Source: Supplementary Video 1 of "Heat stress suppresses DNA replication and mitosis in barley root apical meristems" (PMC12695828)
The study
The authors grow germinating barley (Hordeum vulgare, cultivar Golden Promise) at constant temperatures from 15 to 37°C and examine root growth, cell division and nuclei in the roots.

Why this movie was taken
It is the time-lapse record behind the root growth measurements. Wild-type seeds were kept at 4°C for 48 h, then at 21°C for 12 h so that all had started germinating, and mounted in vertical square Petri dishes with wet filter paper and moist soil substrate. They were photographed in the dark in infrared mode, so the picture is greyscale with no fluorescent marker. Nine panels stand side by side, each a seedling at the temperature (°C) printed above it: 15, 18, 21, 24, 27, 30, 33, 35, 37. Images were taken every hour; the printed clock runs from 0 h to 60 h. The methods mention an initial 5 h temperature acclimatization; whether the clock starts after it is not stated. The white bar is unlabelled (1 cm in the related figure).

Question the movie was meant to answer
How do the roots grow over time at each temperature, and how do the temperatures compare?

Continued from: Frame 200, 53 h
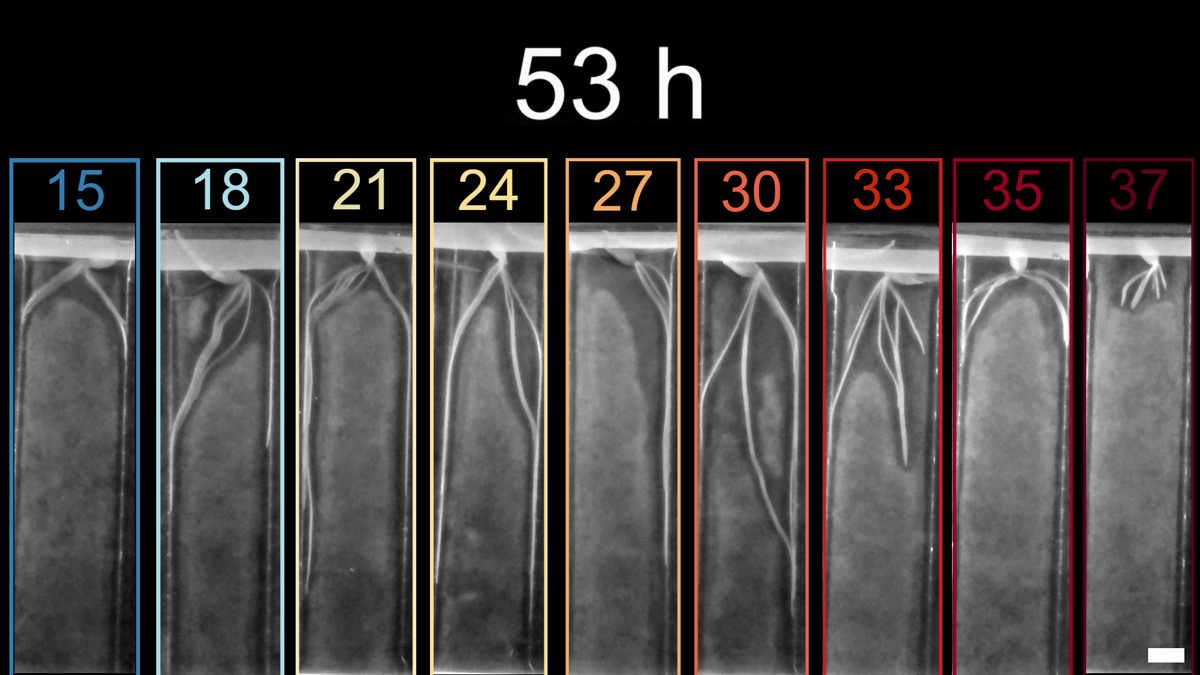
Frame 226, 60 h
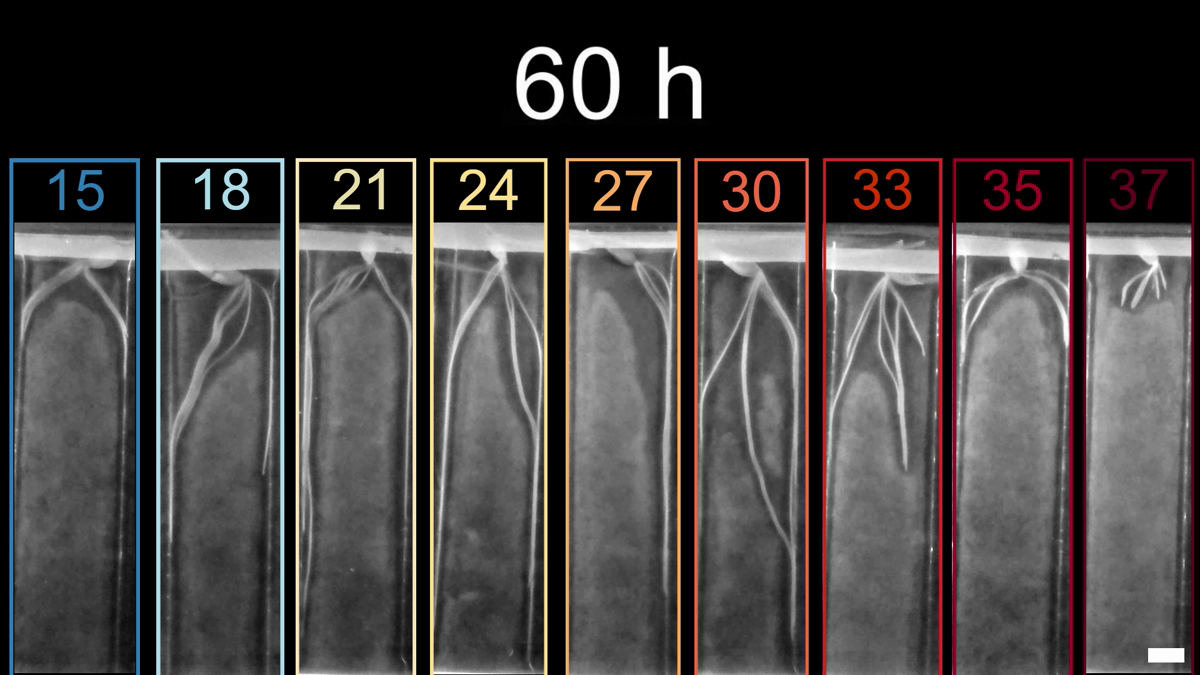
Growth at 33°C has almost faded out by 60 h. Taking the bar as 1 cm, the central tip adds only about 1-2 mm in 7 h, half its already reduced pace or less, although open space lies below it. This stepwise decline strengthens the case that prolonged heat exhausts the growth zone, as a shrinking supply of dividing cells would do, but failing cell expansion would look the same.

The 30°C root is now slowing as well: its leading tip adds only about 0.6 cm, roughly 0.9 mm per hour and half its peak pace, and 27°C adds about 0.8 cm. Roots at 21 and 24°C still gain 1.0-1.2 cm and 18°C about 0.9 cm, while 15°C holds its slow pace with about 5 mm. Grain reserves could be running down sooner in warmth, but a mild form of the fading seen at 33°C is equally possible. Roots at 35 and 37°C remain stalled.

Overall, these single seedlings suggest cold slows a durable process, 21-30°C forms a broad plateau whose warm end gives way late, and heat makes growth fade sooner as it rises: after about 45 h at 30°C, after about 30 h at 33°C and within the first day at 35°C. At 37°C growth was slow from the start.

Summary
Barley seminal roots lengthen at their tips: the meristem divides, and cells behind it take up water and expand, fuelled in the dark by grain reserves. In the first hours, tips from 21 to 35°C all advanced near 1 mm/h, slightly less at 33 and 35°C, probably through expansion of existing cells; only 15, 18 and 37°C were clearly slower. By 15-23 h the seedlings had separated. Leading roots at 24 and 30°C reached about 2 mm/h, 21 and 27°C about 1.7 mm/h, 33°C about 1.2 mm/h, while 35°C faded to near zero. At 37°C roots crept at about 0.2 mm/h from the start and stopped by about 35-40 h. At 18°C growth accelerated, nearing the warm plateau after 33-45 h, while 15°C settled into a slower, stable pace. From about 30-33 h the 33°C roots slowed progressively and had almost stopped by 60 h, and after about 45 h the 30°C root slowed too, to about 0.9 mm/h. No heat-stalled seedling recovered. Cold therefore slowed a growth zone that kept working, whereas heat shortened how long it worked. Failing division, failing expansion or both could explain the stalls; the movie cannot separate them. In Arabidopsis, warmth speeds root growth mainly through division (PMC10233379) and stressful 31°C shrinks the meristem (PMC13443300); whether barley does the same is not shown here.

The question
Taking the bar as 1 cm, the longest roots from about 21 to 30°C grow fastest. By 60 h the leading 24°C root has added roughly 10 cm, 21 and 30°C about 9.5 cm and 27°C about 8.5 cm. The 18°C root adds about 7 cm after a slow start, the 33°C central root nearly 5 cm before fading, and 15°C about 3 cm. At 35°C roots add about 1-1.7 cm, mostly in the first 20 h, and at 37°C 5-6 mm spread over about 35 h. The movie answers partly: the broad pattern is clear at 23, 45 and 60 h, but one seedling per temperature, unequal starts and roots guided by the chamber sides prevent firm ranking within the plateau. The kymograph crosses the clock and adds nothing.

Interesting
1. The decline begins earlier the hotter the seedling: within the first 10-15 h at 35°C, after about 30 h at 33°C and after about 45 h at 30°C, although all three began at similar rates. Heat injury may accumulate until the meristem runs down, though faster use of grain reserves could contribute at 30°C. I am confident of the timing here, not the cause. EdU labelling and cell-length profiles over time, plus returns to 21°C, would test it.

2. At 37°C the seedling shows two roots at 0 h but four by about 8-10 h, all short. Root emergence may tolerate heat better than sustained elongation, perhaps because barley embryos already contain seminal root primordia, which normally emerge over several days (PMC5519606). I am fairly sure of the count. Counting emergence in many seedlings, with sections, would test it.

3. A darker zone in the substrate spreads around growing roots, clearest at 27, 30 and 33°C, where at 33°C its edge stays just ahead of the tips, and stays small at 37°C. Roots may draw water from it, or simply lift it from the plate wall. I am fairly sure of the pattern, unsure of the cause. Moisture measurements and inert threads of root thickness would distinguish these.

